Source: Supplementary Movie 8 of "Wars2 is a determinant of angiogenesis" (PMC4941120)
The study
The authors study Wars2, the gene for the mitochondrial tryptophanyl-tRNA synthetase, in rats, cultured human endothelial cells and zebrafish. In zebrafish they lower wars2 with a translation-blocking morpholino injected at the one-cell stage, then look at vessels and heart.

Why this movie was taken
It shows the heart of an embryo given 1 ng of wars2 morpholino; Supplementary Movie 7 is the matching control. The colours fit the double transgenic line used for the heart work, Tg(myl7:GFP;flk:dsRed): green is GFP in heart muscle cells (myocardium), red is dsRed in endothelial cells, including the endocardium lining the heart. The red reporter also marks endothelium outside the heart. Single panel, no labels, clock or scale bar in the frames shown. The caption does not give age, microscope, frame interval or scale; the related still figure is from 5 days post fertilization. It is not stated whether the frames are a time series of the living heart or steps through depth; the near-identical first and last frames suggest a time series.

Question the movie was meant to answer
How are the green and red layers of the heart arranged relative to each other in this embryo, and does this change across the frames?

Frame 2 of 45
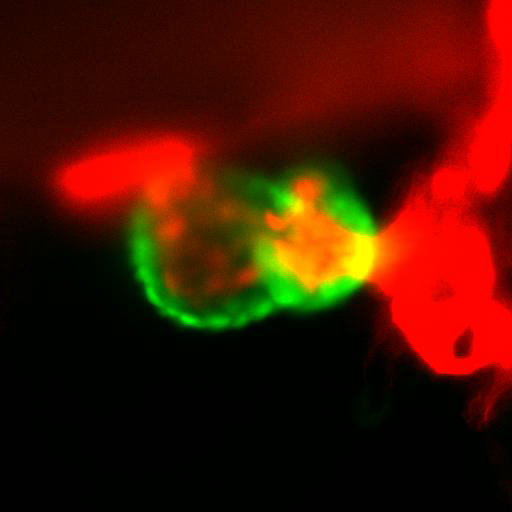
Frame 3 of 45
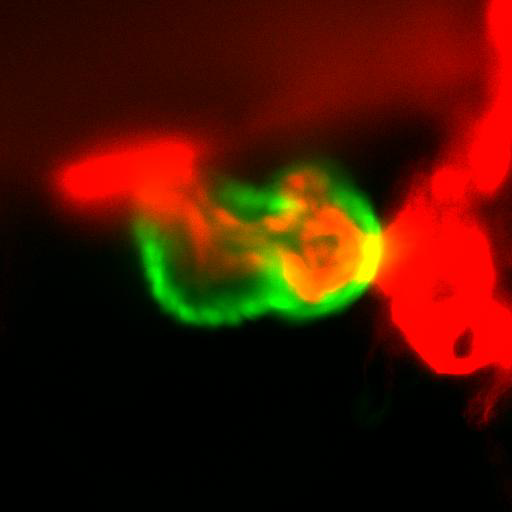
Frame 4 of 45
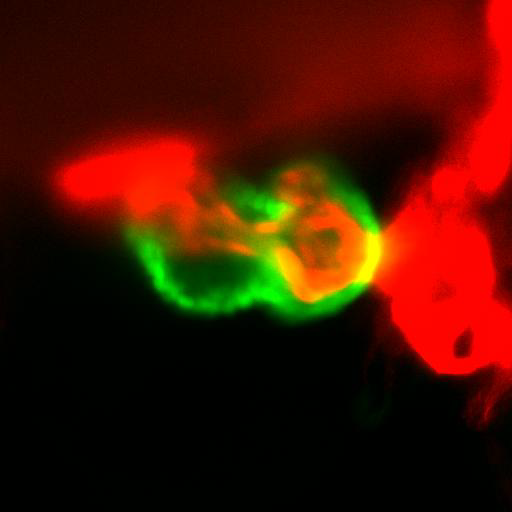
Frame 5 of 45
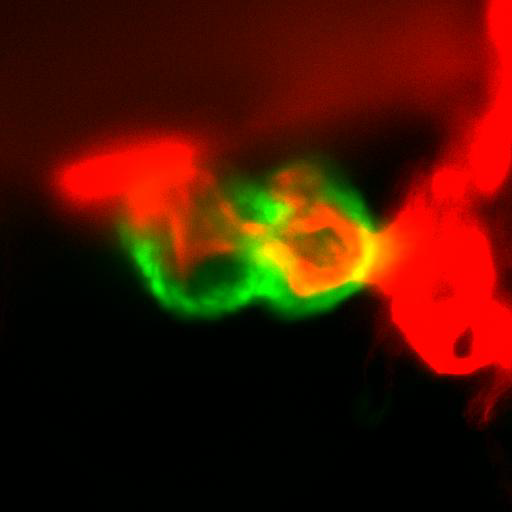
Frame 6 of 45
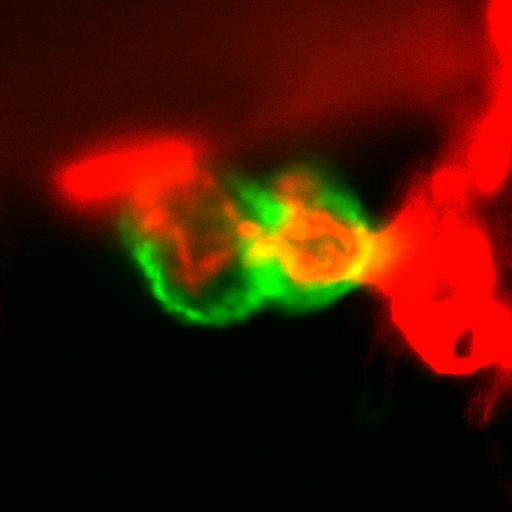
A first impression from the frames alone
The mechanical sequence is compatible with a beat running backwards, from outflow end to canal to atrium. Seen: ventricular contraction begins with inward motion at the outflow end (2, 18). Relaxation starts there and reaches the canal side last (5, 21-22). The atrium begins to close only about 3 frames after ventricular onset (5, 21), first thickening toward the canal. Its inlet end narrows late (8-10, 25). A pause of roughly 11 frames then precedes the next ventricular onset. A short ventricle-to-atrium interval and a long atrium-to-ventricle interval fit a junctional or ventricular pacemaker with retrograde spread. Known: the zebrafish beat normally starts at the venous pole and ends at the outflow. Inference: the notes read this as a slow wait after atrial contraction, but movement alone cannot tell the two apart. Chamber rotation, or passive closing of the atrium by ventricular suction, could mimic it, and the control also shows ventricular contraction after atrial emptying.

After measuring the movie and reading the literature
Backward heartbeat is probably a chamber mix-up
The beat in one wars2-depleted fish heart seems to run backwards only if its thin left-hand chamber is called the ventricle; that chamber looks like the atrium, so the beat most likely runs the normal way with a long rest after it.

No voltage, calcium or blood-flow record exists for these hearts, so conduction is untested. What can be judged is the order of motion and which chamber is which.

The motion is real. In this one morphant the left end of the left chamber pulls in first and the dip moves towards the canal, in 2 of 2 beats that could be timed and at three thresholds. The right chamber bulges, then becomes smallest about 4 frames later, in 3 of 3 beats. A quiet interval with slow refilling follows. The dip takes only about one frame to cross the chamber, so its order is near the sampling limit.

The chamber names are the weak point. In the paper's labelled stills the atrium is thin, dim and beaded, with the arrowed gap between muscle and endocardium; the ventricle is thick and bright and joins a saturated red outflow. In Movie 8 the thin, beaded, widely separated chamber is on the left. In the control the contrast is plain: a thin left chamber and a thick right-hand cup joined to a tapering red vessel. The left chamber also empties for a smaller part of the cycle than the right, in both hearts, as expected of atrium and ventricle.

With those names the morphant sequence is venous end, atrium, canal, ventricle, rest. That is the order described for normal embryos and slow isl1 mutants. A longer rest before the next atrial beat is also known in slowed hearts.

Several measurements do not help or go the other way. The control has no pause, so its alternation alone cannot say which chamber leads; I no longer use it as proof. Its left wall shows no tidy travelling dip (0 of 7 beats), and its right chamber's lower edge is most inward at the right end first (8 of 8). The control heart shifts strongly, the waist by 44-49 px, which confuses fixed-column timing. Brightness overlaps between the morphant chambers, and wall width did not separate them. A bright red rod beside the left chamber resembles an outflow; I take it for inflow endothelium.

Neither movie states its frame rate, so 15.4 against 9.8 frames per beat is not a heart-rate result, and the paper's group rates look alike.

Verdict: the sequence is seen, but a swapped-chamber reading, about 85% likely, makes it ordinary. A retrograde beat remains possible at roughly 6-8% and would need calcium or voltage imaging. Low interest.

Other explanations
A. True retrograde beat, left = ventricle: about 8%. For: red rod beside the left chamber; overlapping brightness; the control timing alone does not refute it. Against: the left wall is thin, beaded and widely detached like the labelled atrium; the control's thick cup is on the right; the left chamber's emptying is the shorter. No electrical test.
B. Left = ventricle, forward conduction with a very long delay: about 3%. Needs the same unlikely labels. With corrected labels the delay is about 4 of 15.4 frames; the control's left-to-right fastest-fall interval is about 3 of 9.8 (6.1-6.2 to 9.3, two thresholds; 5.0 to 9.0 at the third), so no prolongation is shown.
C. Rotation or passive sloshing mimics the wave: about 2% as the whole explanation. For: rocking of 2-4 px and a strong control shift. Against: in the morphant the left wall moves inward while the right bulges outward.
D. Reversed file or stroboscopic sampling: about 2%. Frame rate is unstated. If the control beats near the published 180 bpm, 9.76 frames per beat implies about 34 ms per frame, an ordinary video rate (inference).

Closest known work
Nearest: PMC3473062, passages opened: wild-type and isl1-mutant zebrafish embryos contract inflow, atrium, then rapidly ventricle; mutants are slow without AV block; sibling cycle about 325 ms. Same order; differs in gene and age (2 dpf).
PMC2773122, passages opened: lidocaine slows the heart and lengthens the time from ventricular contraction to the next atrial contraction. Same kind of rest; differs in cause and stage.
PMC7912383, passages opened: ventricles have thicker, trabeculated walls than atria.
PMC4941120, source, passages opened: nothing on conduction found.
PMC6315286, opening of abstract only: Wars2 mutant mouse with hypertrophic cardiomyopathy; not opened.
Left as new: nothing established.

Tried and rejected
Splices or repeated frames: none explaining the result. Column-width profile: failed in the left morphant chamber because the dim top edge drops below threshold. Wall FWHM: did not separate chambers even in the control, where the difference is visible, so it is not a valid test. Control left-wall wave: tested beat by beat, came out against a simple left-to-right wave; far-left third timing also changed with threshold. Control right chamber: outflow-side bottom edge leads, against a simple canal-to-outflow wave; heart shift confounds it. Control direction as proof of labels: withdrawn, because without a pause the alternation can be read either way. Pre-beat atrial kick: only 2-4 px rocking or refill. Gap numbers in a check include wall and blur and were not used.

